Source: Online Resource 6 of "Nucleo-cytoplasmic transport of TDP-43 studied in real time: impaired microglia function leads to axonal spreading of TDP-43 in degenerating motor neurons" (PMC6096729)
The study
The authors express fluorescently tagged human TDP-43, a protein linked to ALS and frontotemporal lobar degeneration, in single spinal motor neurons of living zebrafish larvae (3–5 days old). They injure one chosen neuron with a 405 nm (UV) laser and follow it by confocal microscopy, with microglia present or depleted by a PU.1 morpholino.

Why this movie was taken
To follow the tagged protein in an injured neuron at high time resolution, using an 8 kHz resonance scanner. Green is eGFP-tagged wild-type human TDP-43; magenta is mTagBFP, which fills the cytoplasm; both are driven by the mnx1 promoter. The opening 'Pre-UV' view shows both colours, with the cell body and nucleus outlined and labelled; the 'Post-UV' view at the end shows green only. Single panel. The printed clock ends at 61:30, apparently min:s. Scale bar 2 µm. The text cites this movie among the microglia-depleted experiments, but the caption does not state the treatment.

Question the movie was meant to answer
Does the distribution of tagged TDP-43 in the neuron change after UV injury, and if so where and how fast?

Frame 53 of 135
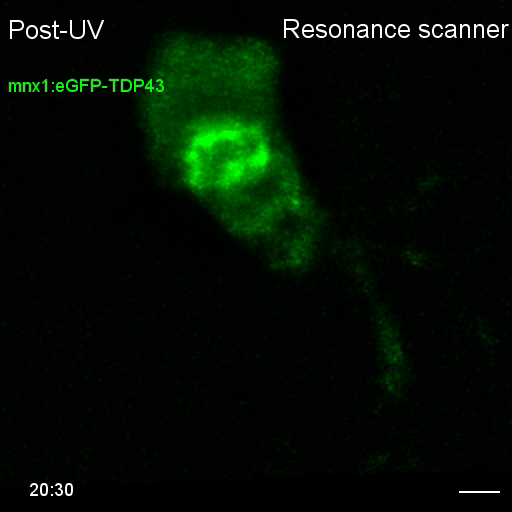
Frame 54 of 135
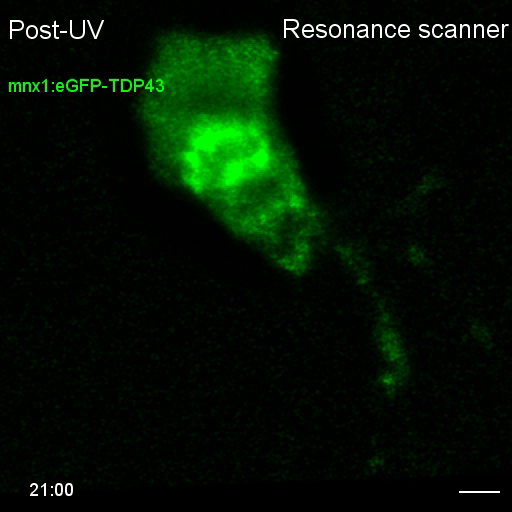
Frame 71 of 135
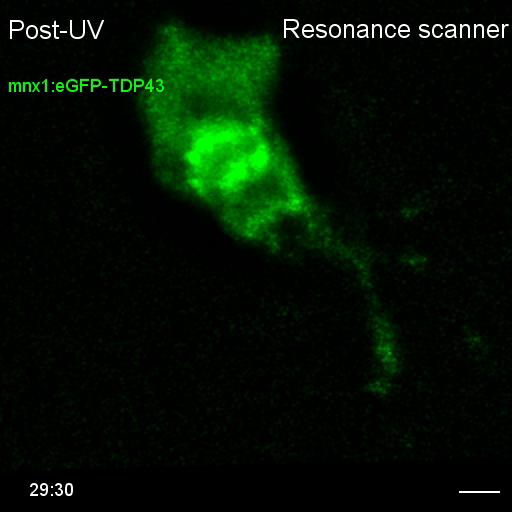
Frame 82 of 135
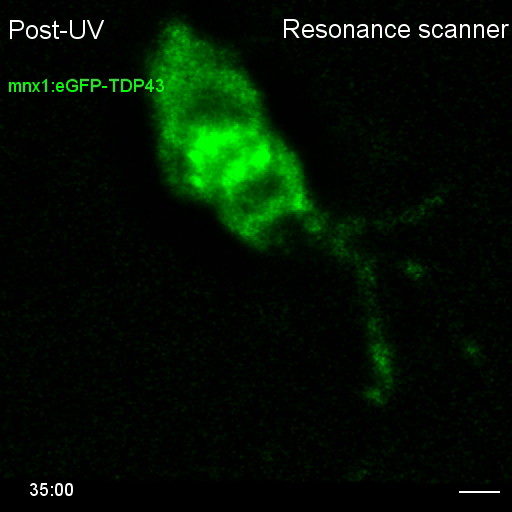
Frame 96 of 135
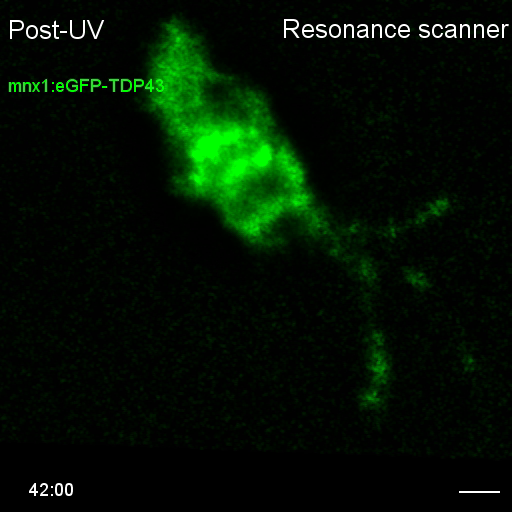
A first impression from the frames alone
A stationary ring of TDP-43 lobes outlasts release of the mobile pool. Seen: after about 16:30 discrete lobes around a dimmer centre keep their arrangement, later thinning to an arc of clumps that still stands out at 61:30. Inference: a tightly bound or solidified nuclear fraction, perhaps on RNA or chromatin, may resist escape even when the mobile pool has equilibrated. In the authors' companion uninjured neuron, accumulations rearrange within minutes, so the stillness could itself be an injury response. Injury may split TDP-43 into releasable and locked fractions.

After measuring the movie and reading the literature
TDP-43 clumps stand still in an injured nucleus
In one zebrafish motor neuron injured with UV light, the tagged TDP-43 clumps in the nucleus largely kept their arrangement for tens of minutes while other TDP-43 spilled into the cell body; clumps in the one uninjured neuron filmed rearranged within minutes, but nobody filmed the injured neuron before the injury, so the cause is unknown.

No movie in this paper follows one nucleus at speed both before and after UV, and none uses FRAP or a chromatin marker. Whether injury causes the stillness, and whether TDP-43 is solidified, therefore remain untested. What can be checked is whether the lobes stand still.

In this one neuron they largely do. Tagged TDP-43 spreads into the cell body at about 11 minutes, yet bright lobes remain at the nuclear site to the end. Comparing the nuclear pattern between frames, allowing shift and rotation, the median correlation is 0.93 one minute apart, 0.86 ten minutes apart and 0.72 forty minutes apart (three pairs), against a mirror-image null near 0.3. In the single uninjured neuron (OR1) it is 0.68 at 50 seconds and 0.45 at five minutes, a little above its null. Noise added to the injured cell does not reproduce this fall, though averaging OR1 softens it and some of its fits reach the rotation limit. The injured lobes erode: their area drops from 14.0 to 8.4 square micrometres.

The stated onset is wrong. The lobes do not arise at 16:30; that is when the display stops clipping. The same gaps and lobes are visible from 2-6 minutes, before release. Early stillness is less certain: correlation is 0.81 over four minutes, and frames 13 and 20 match frame 40 at only 0.57 and 0.63. The pre-UV view looks alike by eye but is not securely matched.

A second injured neuron (OR4) is also fairly still before release, but its pattern already matched its pre-UV view, and its lobes reorganise once the cell deforms. So stillness before release is 2 of 2 injured nuclei, and a layout kept after release is 1 of 2. A bright remnant of some form recurs in OR4, OR5 and OR7.

The best reading is that accumulations present before release are unmasked as free TDP-43 leaves and then erode slowly. An injury-linked arrest of the nuclear interior is plausible, with precedent in chromatin compaction on energy loss, but cell-to-cell variation is nearly as likely. A TDP-43-specific solid is not shown: stress-induced nuclear TDP-43 bodies can keep exchanging. Passive egress and RNA-dependent retention are known.

The source paper reports the slowly disintegrating nuclear core and the mobile granula of healthy cells, but I found no statement that granula stop moving after injury. The deciding test is to film several nuclei before and after UV with tagged histone, inert nuclear GFP and FRAP.

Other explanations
(1) Tightly bound or solidified TDP-43 (the reader's reading). For: lobes outlast loss of nucleoplasmic signal and erode slowly. Against: a still shape does not show still molecules; clipping prevents measuring a fraction; OR4 lobes reorganise. Not tested (no FRAP). 0.1.
(2) Stillness is ordinary cell-to-cell variation, or OR1 is unusually mobile or its nucleus rotates or drifts in focus. For: one control; OR4 matches across UV; OR1 fits sometimes reach the rotation limit; averaging softens OR1's decay. Against: OR1 shows clumps merging and separating and the paper calls granula highly dynamic. 0.35.
(3) Accessible volume around nucleolus or condensed chromatin without binding. For: ring with dim centre. Against: lobes stay brighter than cytoplasm for 50 min after release. Not tested (no inert nuclear GFP). 0.1.
(4) Imaging artefact (duplicates, clipping, registration). Against: correlations fall gradually; lobes are largely unclipped in frames 46-53 and late frames; translation correction cannot freeze internal rearrangement. 0.05.

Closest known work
Nearest opened: PMC6096729 (the source): persisting nuclear core after injury and mobile granula in health. Left as new: measured stillness of the lobes in one injured neuron and the contrast with one uninjured neuron. PMC10023653 (opened): oxidative stress gives nuclear TDP-43 puncta and anisosomes that still exchange by FRAP, whereas TDP-43 sequestered in acetylation-mimic inclusions is immobile; cultured cells, molecular mobility; argues against assuming stress solidifies TDP-43. PMC5935693 (opened): egress largely passive and size-dependent; no injury imaging. PMC10931518 (opened): RNA-bound assembly retains nuclear TDP-43; no dying cells. PMC4635527 (opened): ischaemia-like stress compacts chromatin and slows histone H1; not TDP-43. PMC3471959 (not opened, abstract): large bead movements in nuclei are absent after ATP depletion. PMC13086584 (not opened, abstract): TDP-43 forms non-liquid clusters in paraspeckles.

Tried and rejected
Mobile/bound split and ring:cytoplasm kinetics: rejected for clipping and the 1.4x brightness step. Onset at 16:30: rejected, that is when clipping ends. Noise as sole cause of OR1's decay: not sufficient, though averaging OR1 softens the decay. A pre-UV to post-UV match in OR6: looks alike by eye but the correlations do not secure it. Pattern motion in OR5 and OR7: too clipped. OR3 as a sublethal case: too small.

